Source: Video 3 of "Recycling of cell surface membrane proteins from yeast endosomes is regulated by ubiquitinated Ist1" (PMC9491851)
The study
The authors use live imaging of Saccharomyces cerevisiae to ask which internal compartments are visited by different cell surface proteins, including nutrient transporters, and which factors control this traffic.

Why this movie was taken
It follows a transporter and a compartment marker together after a change in medium. Wild-type cells co-express Mup1-GFP (green), the methionine transporter, and Sec7-mCherry (magenta), a marker of the trans-Golgi network. Three panels show the same cells: Mup1 left, Sec7 centre, merge right. The label 'Methionine' marks addition of methionine, the Mup1 substrate, by fluid exchange; the related figure used a 30 s pulse at 20 µg/ml. Airyscan confocal time-lapse, with frames a few seconds apart; a printed clock reaches 256 s. No scale bar is visible. The listed caption names Vps4-mCherry and long intervals, but the frame labels and clock indicate Sec7 and the short-interval series.

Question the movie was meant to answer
Where is Mup1 over time after methionine is added, and how does its position compare with that of Sec7?

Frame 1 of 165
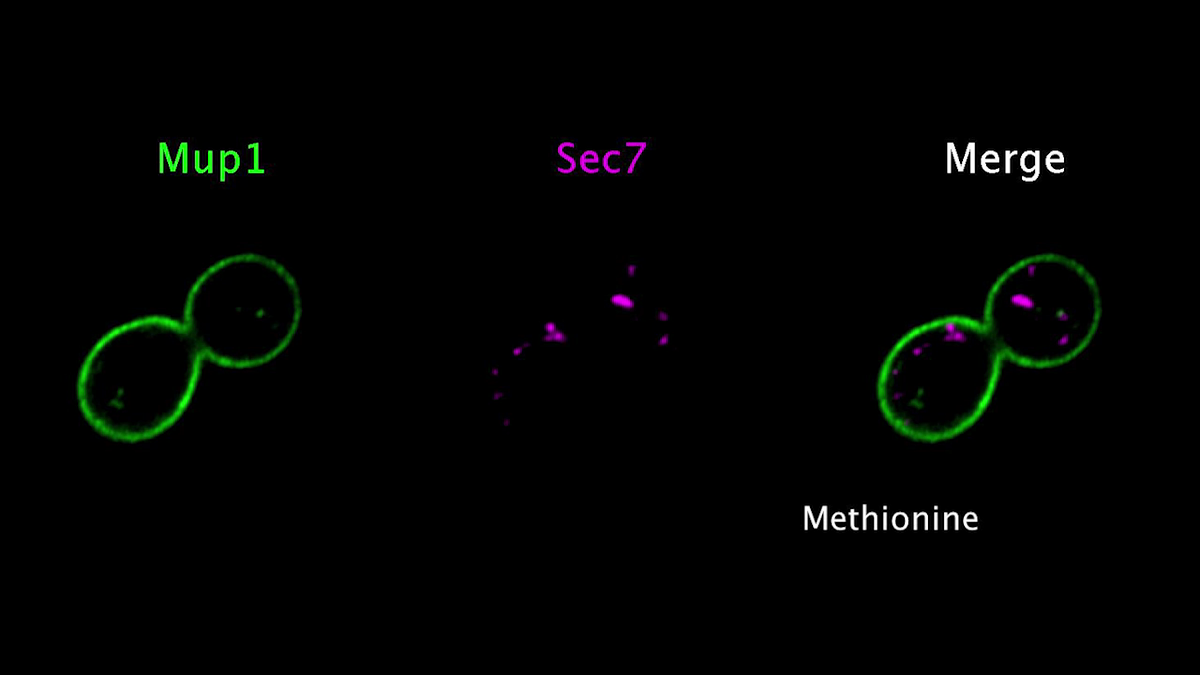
In this pair of budding yeast cells, joined at a neck, Mup1 sits at the surface, ready to import methionine. Mup1-GFP outlines both cells almost continuously, as expected when methionine is scarce and the transporter is retained at the plasma membrane.

From other work, methionine transport shifts Mup1 into an inward-facing conformation that the adaptor Art1 and ubiquitin ligase Rsp5 recognise [PMC7449699]. Ubiquitinated Mup1 is then internalised by endocytosis and sorted by ESCRT complexes into the vacuole for degradation, so uptake falls once the nutrient is plentiful. Sec7 activates Arf1 at the trans-Golgi network, whose scattered cisternae mature and turn over within minutes. Some studies propose that this compartment also acts as yeast's early endosome, which is what the experiment tests: does internalised Mup1 enter Sec7 compartments or bypass them?

The methionine label is already on, but no clock is running yet, so this image was probably taken before the addition and serves as the resting state. A few faint Mup1 puncta lie inside; these could be endosomes from basal turnover or newly made transporter in transit. Most are separate from the Sec7 structures, although one in the rounder cell touches a Sec7 spot. That contact could be overlap or mere proximity, and one frame cannot distinguish them. Little Mup1 signal fills the cell interiors, so vacuolar delivery appears low.

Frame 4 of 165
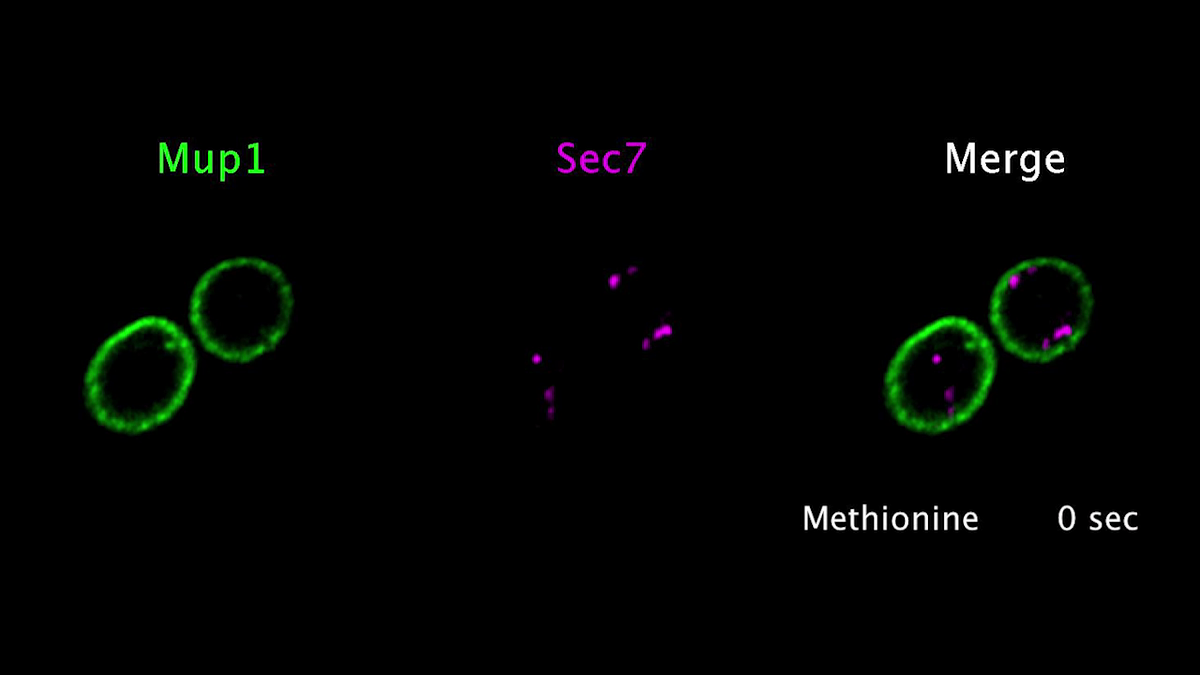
Mup1 is still almost entirely at the plasma membrane, and the clock now reads 0 s, so this is effectively the baseline and shows no methionine response yet. The outlines are slightly smaller, the rims broader and grainier, and the neck is gone, which fits a shift to a different optical section better than cell separation or Mup1 removal. An oblique cut through the membrane would also reveal patchiness; from other work, Mup1 concentrates in eisosome-associated domains when methionine is scarce, a possible source of the grain.

The earlier interior Mup1 puncta are not in this section, so their fate is unknown. One Mup1 spot lies just inside the membrane of the larger cell, facing its neighbour, with no Sec7 beside it. It could be an endosome or a membrane fold. Sec7 marks a different set of trans-Golgi elements, through both refocusing and probably their own movement, and most carry no detectable Mup1.

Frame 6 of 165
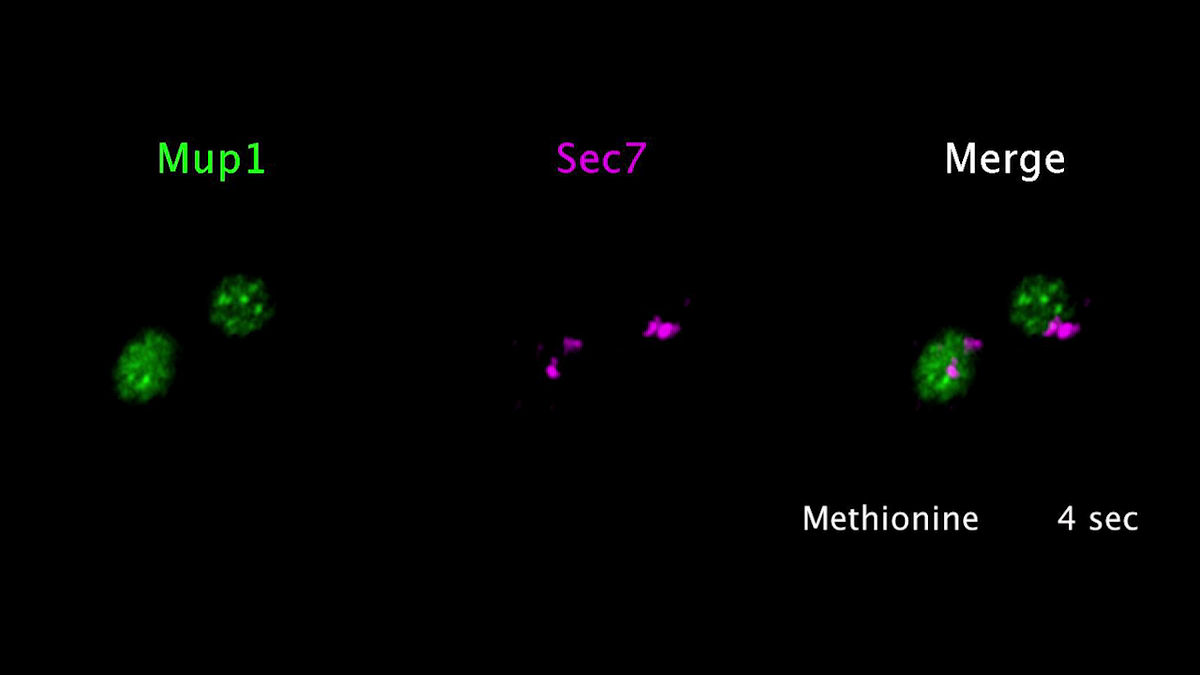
Mup1 has not moved inward in these 4 s. The focal plane now cuts through one cap of each cell, so the plasma membrane is seen face-on and the rims become smaller, filled discs. Endocytosis would not be expected to turn a continuous outline into such a disc this quickly, so the inner Mup1 signal should not be read as vacuolar or endosomal.

This view shows Mup1 unevenly spread within the membrane: several bright patches stand out against a weaker mesh in the rounder cell, while the larger cell is more uniform with a few spots. The patches are probably eisosome-associated domains, supporting the earlier reading of the grainy rim, but forming endocytic sites or endosomes just beneath the membrane could look similar.

Sec7 compartments in the rounder cell extend past the Mup1 disc yet remain within its former outline, so the two channels may sample different depths. The Sec7 spot over Mup1 in the larger cell is therefore not evidence of shared membrane.

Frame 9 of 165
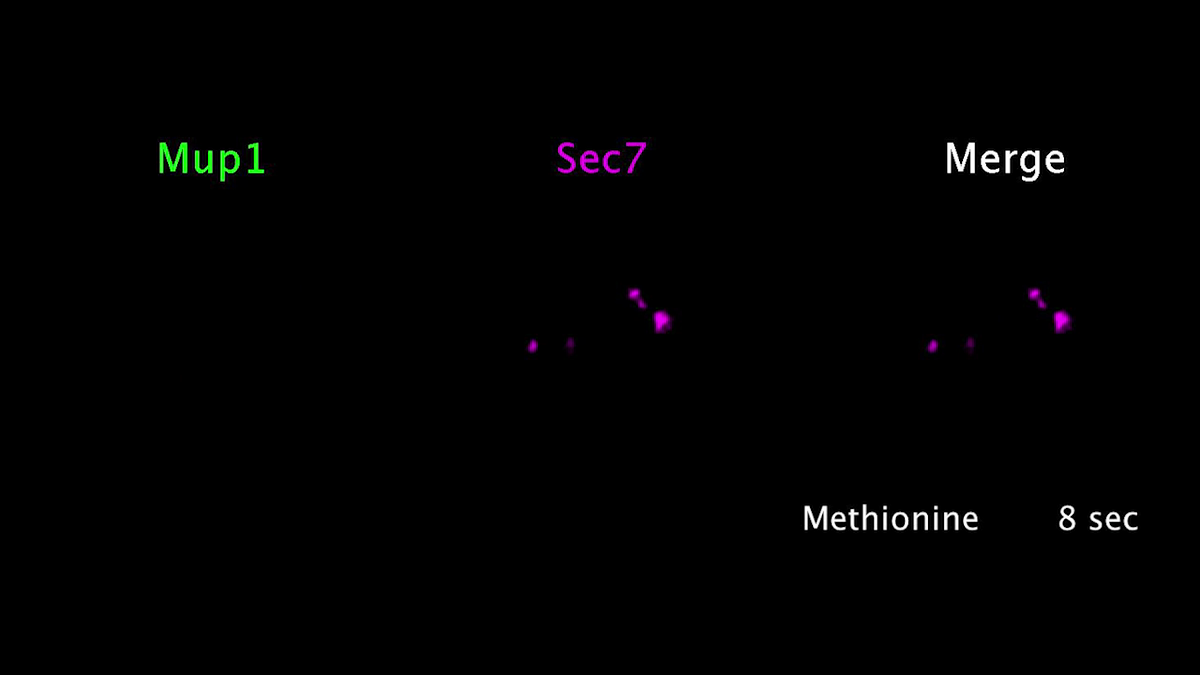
The transporter cannot be followed at this moment: Mup1-GFP is absent from both cells, while Sec7 compartments still mark them in place. Four seconds is far too short for endocytosis and degradation to remove the whole surface pool, and internalised Mup1-GFP would first light up endosomes. The preceding cap-like view makes a further focus shift during fluid exchange the likeliest cause, with the GFP image falling outside the cells. A missed GFP exposure would look the same. Sec7 remaining visible strengthens the suspicion that the two channels sampled different depths or instants.

The trans-Golgi network is still present as discrete elements. In the rounder cell, one large Sec7 structure stays near the earlier cluster and smaller ones appear away from it; the larger cell has two spots, one of them weak, near the position of an earlier element. Movement, maturation and refocusing could all contribute. Sec7 without Mup1 here is not evidence that Mup1 bypasses this compartment.

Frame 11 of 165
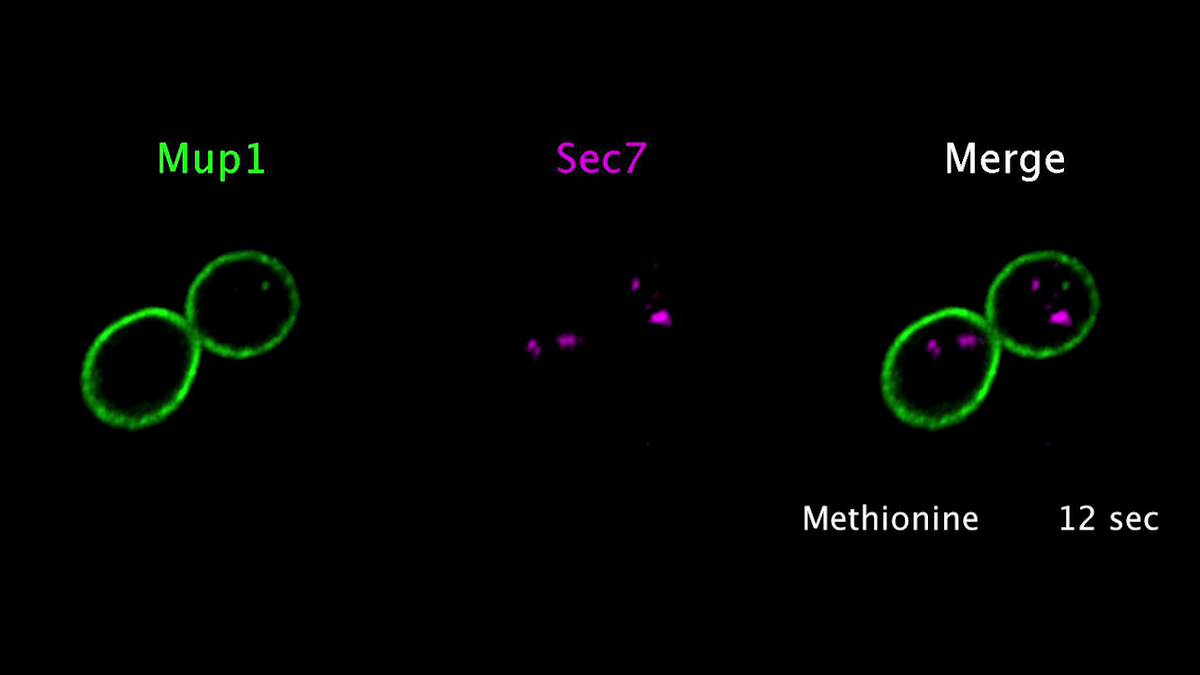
Mup1 is still at the plasma membrane 12 s into the clock, with both cells again outlined by a nearly continuous rim. Transporter synthesis could not rebuild a whole surface pool in 4 s, so the blank Mup1 image was an optical or acquisition gap, as suspected. Methionine may already be entering and Art1-Rsp5 may be starting to ubiquitinate Mup1, but neither step is visible, and no mass internalisation has begun. The dark interiors also show no vacuolar build-up.

The rounder cell contains one faint Mup1 punctum well inside the membrane, clear of every Sec7 element in this section. It is probably an endosome, but similar spots were present at the start, so it need not be methionine-induced. Sec7 compartments keep roughly their places: the large one in the rounder cell persists, and the weak one in the larger cell is now brighter. Sec7 recruitment during cisternal maturation could explain that brightening, but so could refocusing.

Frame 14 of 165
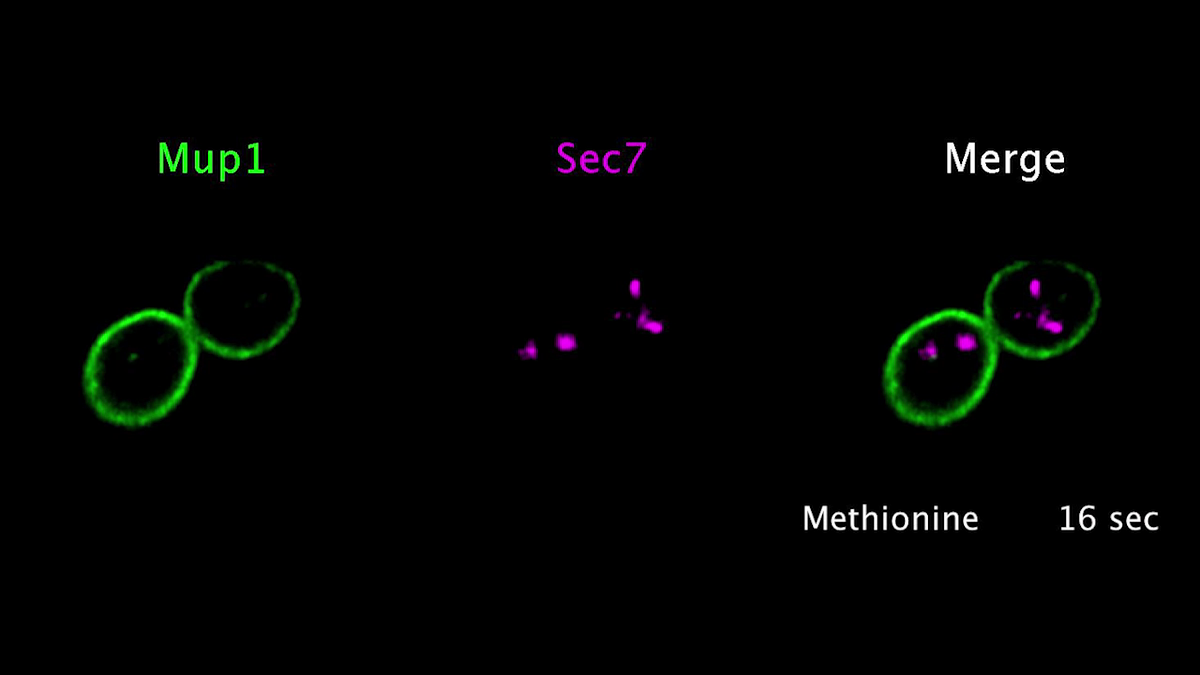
Mup1 remains mostly at the plasma membrane, with no clear methionine-driven internalisation by 16 s. The rounder cell's rim is dimmer, and its side away from the neighbour is flattened and nearly broken. Its interior gains no Mup1 and the adjoining cell keeps a strong rim, so movement or refocusing during the scan is likelier than selective endocytosis.

The larger cell now has a faint Mup1 punctum at the edge of its weaker Sec7 compartment, with slight overlap in the merge. This is the arrangement expected if an endocytic carrier meets the trans-Golgi network, but newly made Mup1 leaving it, or a separate endosome lying close by, would look the same. The rounder cell's punctum persists but is fainter, still clear of Sec7.

Several Sec7 elements brighten in both cells at once. Individual cisternae normally mature out of step, so refocusing now seems a better explanation than Sec7 recruitment, including for the brightening noted earlier.

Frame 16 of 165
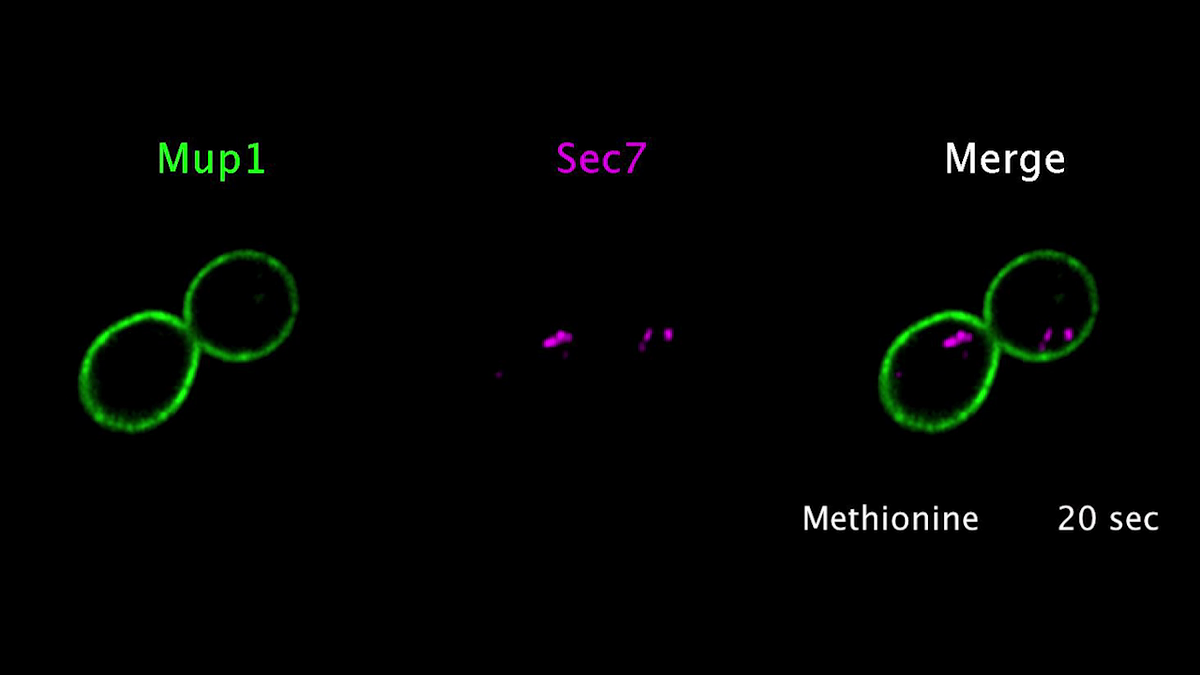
Mup1 is still held at the plasma membrane at 20 s, with no sign yet of a methionine-driven wave of endocytosis. The rounder cell's rim is a complete circle again, so its flattened, broken side was indeed movement or refocusing, not local loss of transporter. Both interiors stay dark, arguing against appreciable vacuolar delivery.

The rounder cell's faint Mup1 punctum persists near its earlier place, still apart from Sec7. That persistence favours a real compartment, probably an endosome, over noise. In the larger cell, the Mup1 spot and the Sec7 element it touched have both left this section, so their contact cannot be tested for shared movement.

The trans-Golgi elements are rearranged in both cells: the larger cell has an elongated cluster facing its neighbour, and the rounder cell has lost its large element but shows others near the membrane. Cisternae move, but Sec7 turnover usually takes longer than 4 s, so a changed focal plane probably contributes. None carries detectable Mup1.

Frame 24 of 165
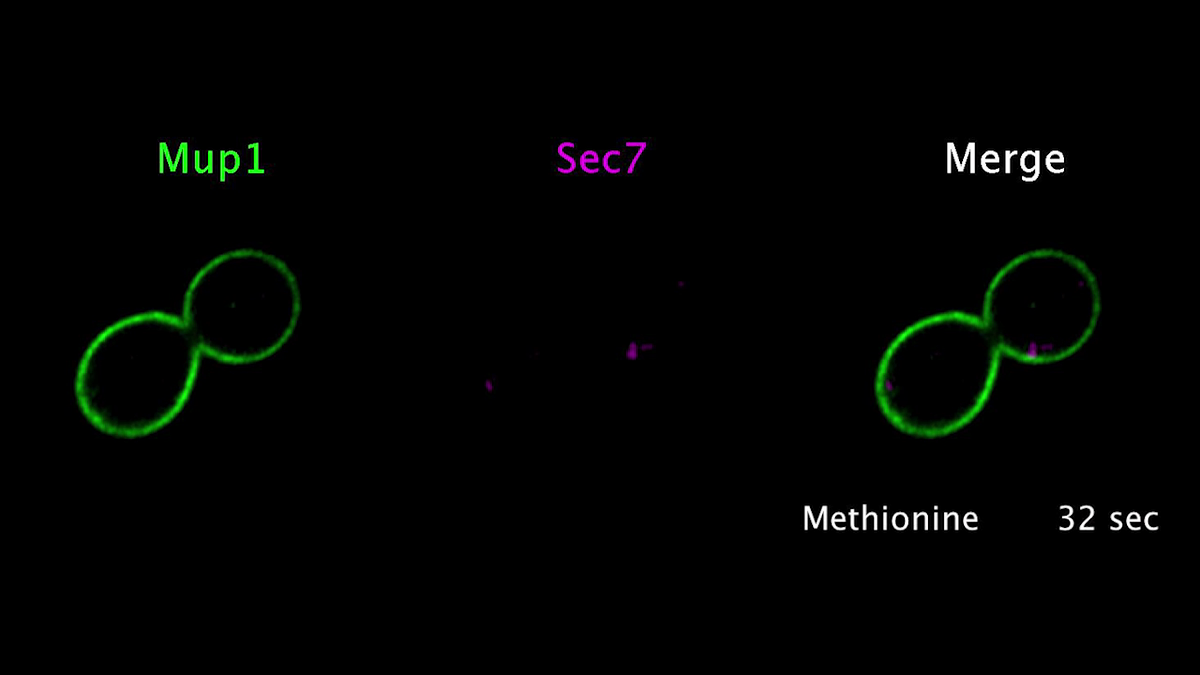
Mup1 stays at the plasma membrane through 32 s, with strong rims and dark interiors showing no wave of internalisation or vacuolar build-up. Recognition by Art1-Rsp5 and assembly of endocytic sites could be under way, since from other work an actin-based endocytic event itself takes tens of seconds, but neither is visible.

Faint Mup1 puncta come and go: several appear in the larger cell at 28 s and are almost gone at 32 s. In the rounder cell, the persistent punctum fades while another, first seen nearer the cell centre at 28 s, remains. These are probably small endosomes crossing the section, too few to call a methionine response, and they remain separate from Sec7.

The larger cell's Sec7 cluster is gone by 24 s, and the remaining Sec7 is weaker in both cells. The neck also reappears as a gap between the bright rims, so refocusing probably contributes alongside cisternal movement. The rounder cell's Sec7 element overlaps the surface rim near the neck, which shows closeness to the plasma membrane, not Mup1 entry into the trans-Golgi network.

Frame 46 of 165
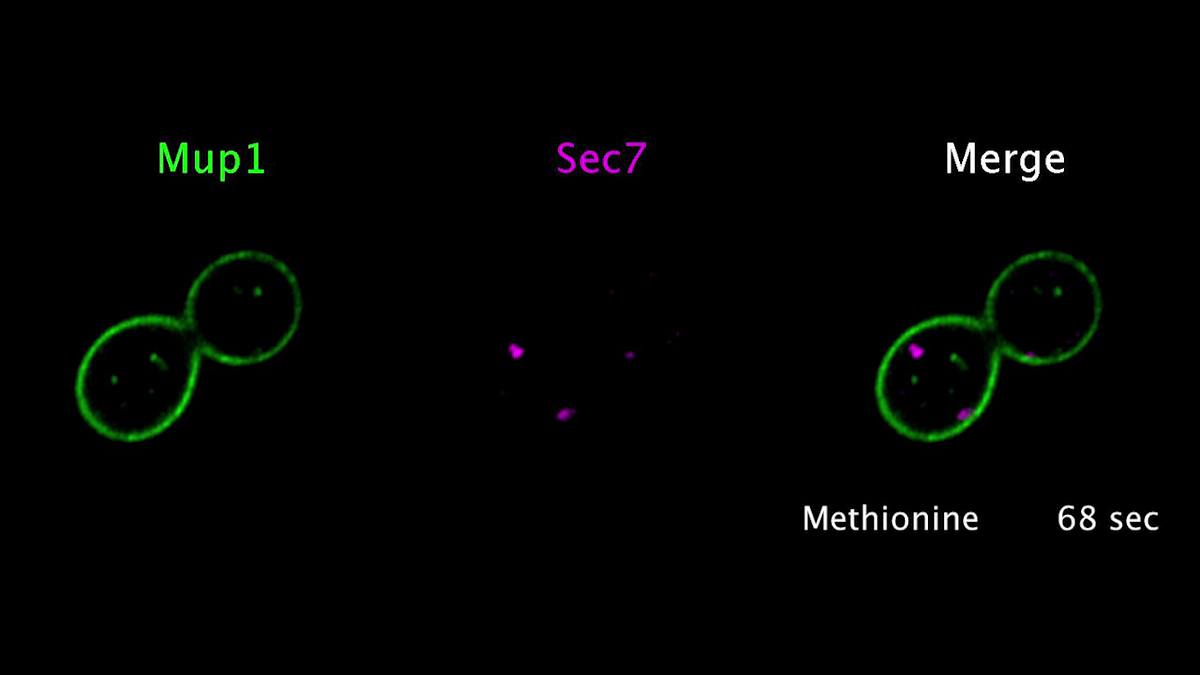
Mup1 now appears in clearer internal compartments in both cells, probably the first endosomes receiving transporter after methionine. The larger cell shows a bright punctum at 36 s, with similar puncta in every later image. The rounder cell gains distinct ones from 40-44 s, and by 68 s the larger cell has several, including an elongated one that could be a tubule or endosomes side by side. The outlines stay steady, so refocusing explains this less easily than before, although existing endosomes drifting into the section remain possible. Most Mup1 is still at the surface, with no vacuolar filling.

The brightest puncta carry no detectable Sec7, which favours an endosome distinct from the Sec7 compartment. One exception matters: in the larger cell a faint Mup1 punctum borders a Sec7 element at 48 s, and at 52 s two weak Mup1 spots lie inside what is probably the same element, well away from the rim. By 56 s that element is stronger in Sec7 and carries no detectable Mup1. A small amount of Mup1 may therefore have passed through the trans-Golgi network, though newly made transporter leaving it, or chance overlap in one section, would look the same. Sec7 elements rearrange faster than Mup1 puncta: the rounder cell's large one, prominent at 56–60 s, is nearly gone by 68 s, through movement out of the section or Sec7 loss.

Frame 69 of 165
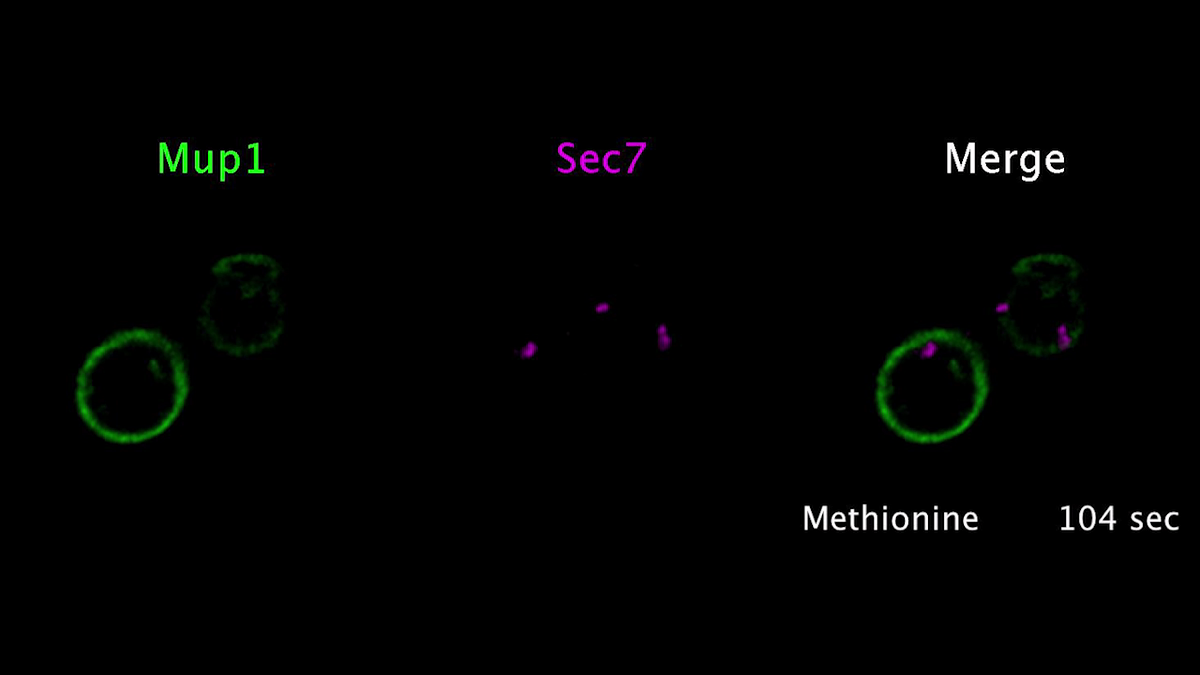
Mup1 is now held in longer-lived internal compartments in both cells, as expected if endosomes are collecting internalised transporter. In the larger cell, one punctum brightens between 68 and 84 s and stays strong through 96 s. It may be gaining Mup1 by fusion with endocytic vesicles, though better focus could contribute. Its elongated neighbour peaks near 72 s, then fades by 92 s, through movement out of the section or loss of cargo. The rounder cell keeps a small, rearranging cluster. Most Mup1 remains at the surface, with no vacuolar filling.

At 80–84 s a Sec7 element lies beside the brightening punctum but stays resolvable from it; by 92 s that Sec7 is gone while Mup1 persists. This strengthens the case for a separate endosome, though brief transfer during contact remains possible.

By 104 s, the shrunken outlines, lost neck and Sec7 outside the rounder cell's dim, broken rim indicate refocusing or movement during the scan, not sudden surface clearance.

